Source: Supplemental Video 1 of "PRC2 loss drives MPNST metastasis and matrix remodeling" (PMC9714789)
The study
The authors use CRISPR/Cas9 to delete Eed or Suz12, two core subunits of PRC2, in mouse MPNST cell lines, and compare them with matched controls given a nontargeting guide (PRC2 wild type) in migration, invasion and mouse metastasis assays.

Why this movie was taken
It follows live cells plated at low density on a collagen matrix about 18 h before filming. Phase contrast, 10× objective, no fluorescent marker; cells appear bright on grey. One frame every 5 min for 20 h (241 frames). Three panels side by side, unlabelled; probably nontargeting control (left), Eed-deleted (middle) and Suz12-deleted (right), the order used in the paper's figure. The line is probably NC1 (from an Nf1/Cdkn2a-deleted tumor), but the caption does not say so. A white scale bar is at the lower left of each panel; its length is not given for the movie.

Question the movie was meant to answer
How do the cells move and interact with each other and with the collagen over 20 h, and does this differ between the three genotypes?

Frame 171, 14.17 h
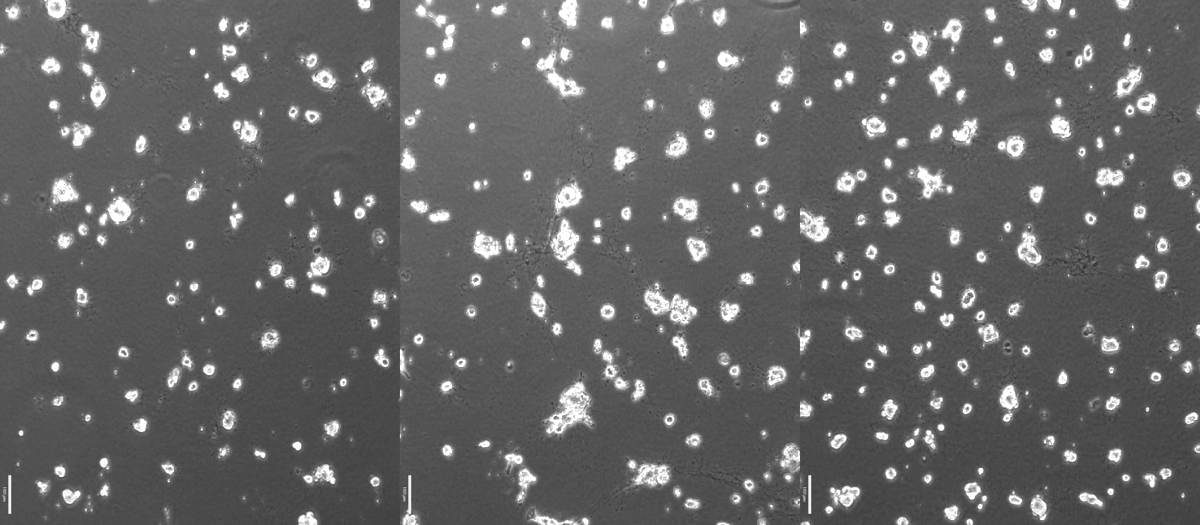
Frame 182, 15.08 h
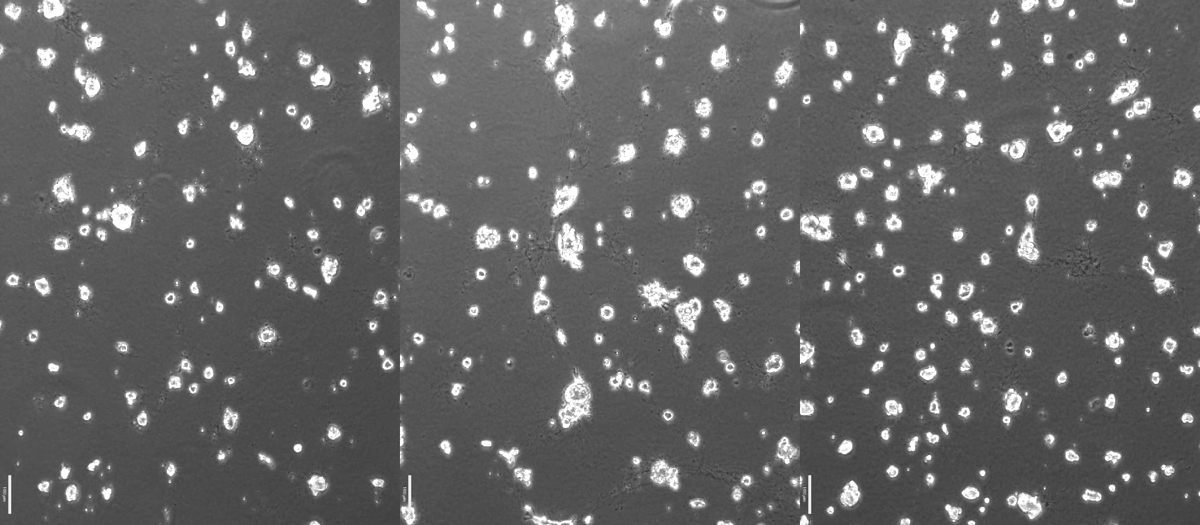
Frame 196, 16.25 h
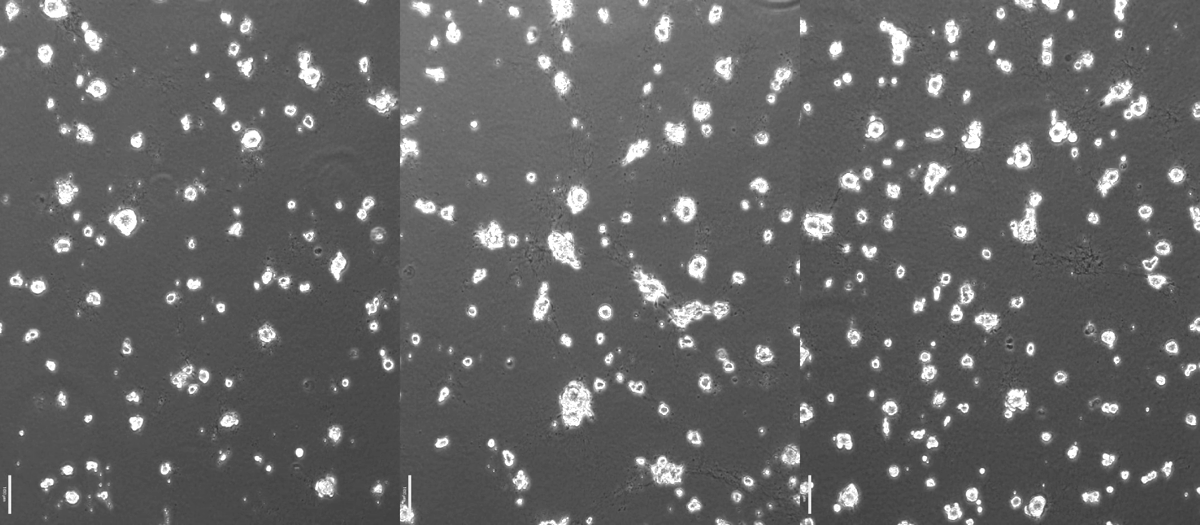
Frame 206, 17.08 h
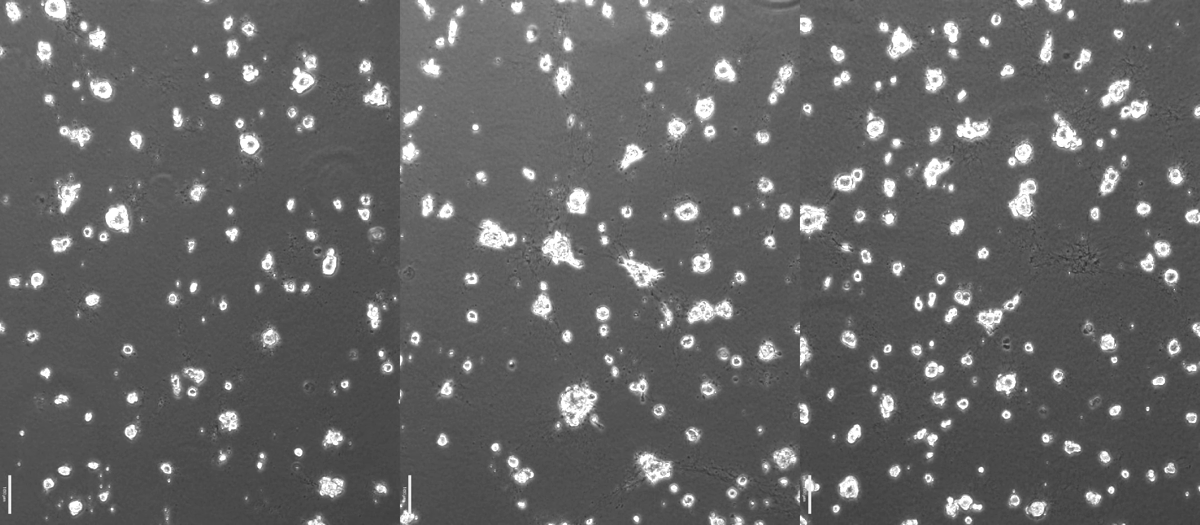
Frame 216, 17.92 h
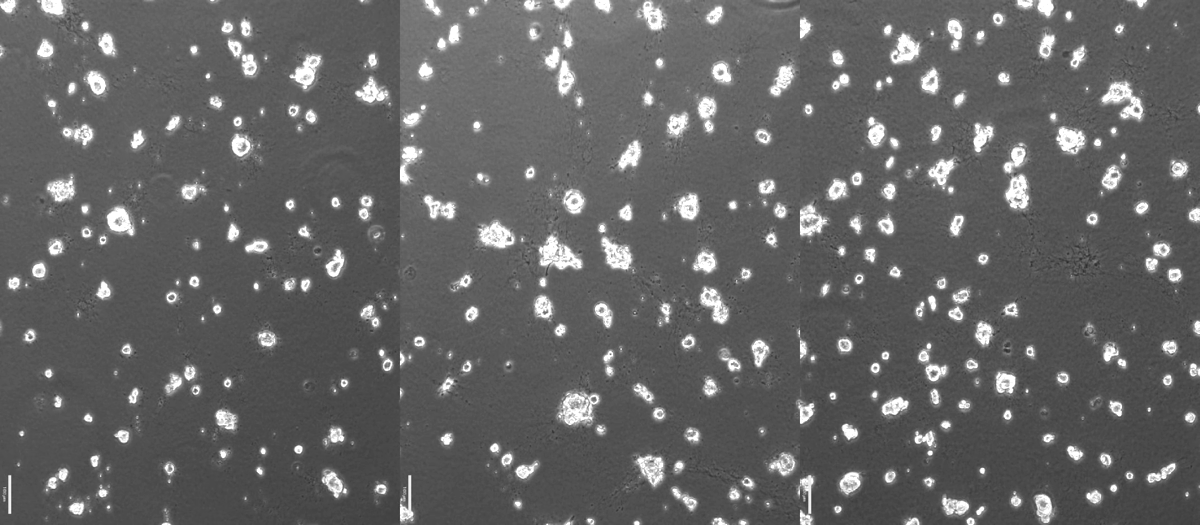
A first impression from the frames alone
The returning group stops at its old footprint instead of completing the approach to the mass. Seen: after parting from the spiky cluster the group retraces its trail, reaches about its starting position near 17.9 h, rounds up and stays within a short distance of it to 20 h. The triangular mass keeps pointing at it, and their gap fluctuates without closing. If attraction to the mass were the only drive, stopping at the old site would be a coincidence. Inference: the footprint may be an adhesive or mechanical trap (denser collagen, deposited matrix, shed membrane), or the aligned track may end there. The notes attribute the stall to front adhesions releasing and do not consider homing.

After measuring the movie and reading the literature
Tumour-cell cluster stops at its earlier resting place
In one case, a clump of tumour cells on collagen went out along a line, met another clump, came back along the same line and stopped on the marks it had left, short of a larger clump; none of 12 other vacated resting sites was reoccupied.

Needed but not possible here: removing the partner mass during a return, and imaging collagen in the patch. The cause of the stop is therefore inferred, from one event.

The event is real. In the presumed Eed-deleted field a group of cells sits for about six hours on one spot, moves some 60 px down an oblique line to a spiky cluster, joins it, parts, and comes back by nearly the same route. It arrives at 20-30 px/h, stops abruptly with up to 96% overlap of its old outline, and is still there when filming ends two hours later. The triangular mass keeps an arm toward it; the gap shrinks to 19 px, reopens to 33 and ends at 24. Stage drift or splicing does not explain this.

Two details change the story. In the first hour and a half the tracked cluster lay 50 px down the same line and then joined cells already at the patch. And the group that came back is larger, after merging with its partner.

Does the footprint hold the group? One fact favours a stop fixed in the substrate: the mass's face was 12 px nearer on the second visit, yet the group stopped within about 5 px of its old place. Against a general rule, only this group's site, 1 of 13 vacated after departures of 40 px or more, was reoccupied, though some of the others share a group, and smaller returns do occur (11 of 74). Clusters that moved onto old ground did not slow (7.9 against 7.8 px in the next hour) or stay more often (1 of 8 against 9 of 20). These samples are small, and no other far-travelling group crossed its old patch, so a trap is not excluded. A two-hour rest is ordinary here: 75% of such windows are restful.

I favour an ordinary account (about 55%): shuttling along a collagen line between two neighbours, resting where the line's visible texture ends. Against it, a faint strand may continue toward the mass. A footprint trap or homing (20%), a balance of forces (15%) and chance (10%) remain.

The paper appears to plot this trip as a cyan hairpin in Fig 2D without discussing it. To-and-fro movement on self-made footprints is established for single cells (PMC8257581); what is left is one collective example. Video 2 is a crop of the same fields, so no replicate exists.

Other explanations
1. Footprint as adhesive or mechanical trap, or homing (about 20%). For: overlap up to 0.96, abrupt stop, place kept while T's face came 12 px nearer. Against homing: 0 of 12 other vacated sites were reoccupied in the 63-184 frames left (G's site, same test, is detected at frame 214). Some of the 12 belong to the same group, so fewer than 12 independent groups. The clearest footprint (right panel, about (1083, 270)) was never reoccupied. With the looser limit of 20 px, 11 of 74 departures came back within 8 px, so small returns do occur. Against a trap: G had already left the patch after about 6.5 h; clusters moving onto old ground did not slow (next-hour 7.9 px, n=10, G included, against 7.8 px, n=24, p=0.86) and stayed 2 h in 1 of 8 against 9 of 20. These are small, and old ground means occupancy, not measured collagen. The decisive case, another far-travelling group crossing its own old patch, does not occur.
2. Balance of pulls or barrier set by T (about 15%). For: both stops lie about 20-40 px from T and T points at G. Against: T's edge moved 12 px relative to the patch without moving the stop.
3. Chance (about 10%). If any stop along roughly 90 px of line were equally likely, landing within 6 px has odds near 1 in 8 (estimate, not measured).
4. Drift or editing artefact: rejected.

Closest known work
Nearest: PMC8257581 (opened): single MDCK cells on fibronectin patterns leave long-lived footprints (fibronectin and laminin found), run freely within visited ground and reverse at its edge, giving to-and-fro paths. Same: movement confined to a line already visited. Differs, and left as new: one multicellular tumour group on collagen, turning back after contact with another group and resting at the end of visited ground; no conditioned-substrate test here.
PMC9091308 (opened): breast cancer cells follow hyaluronan- and vesicle-coated trails. Same: trails guide movement. Differs: followers, not return and stop.
PMC10483614 (opened): cancer clusters in gels extend outgrowths toward neighbours and coalesce. Differs: in passages read, no failed approach or return.
PMC10760762 (abstract listing only): leader cells protrude along aligned collagen.
PMC9714789 (source, opened): see above.

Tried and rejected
Long-lived single cells as gel-drift markers: only 4 in the middle panel, mostly broken tracks; patch texture matched instead. Texture-energy map as footprint mask: dominated by cell halos, so occupancy was used. First tracking of T failed after frame 150 and was redone from the last frame. Automatic tracks split on merging, so a check lists G itself as a non-return; the departures of 40 px or more were therefore rechecked by site occupancy, which does find G. Video 2 as replicate: same fields. Cannot be run here: partner ablation, collagen or fibronectin imaging.

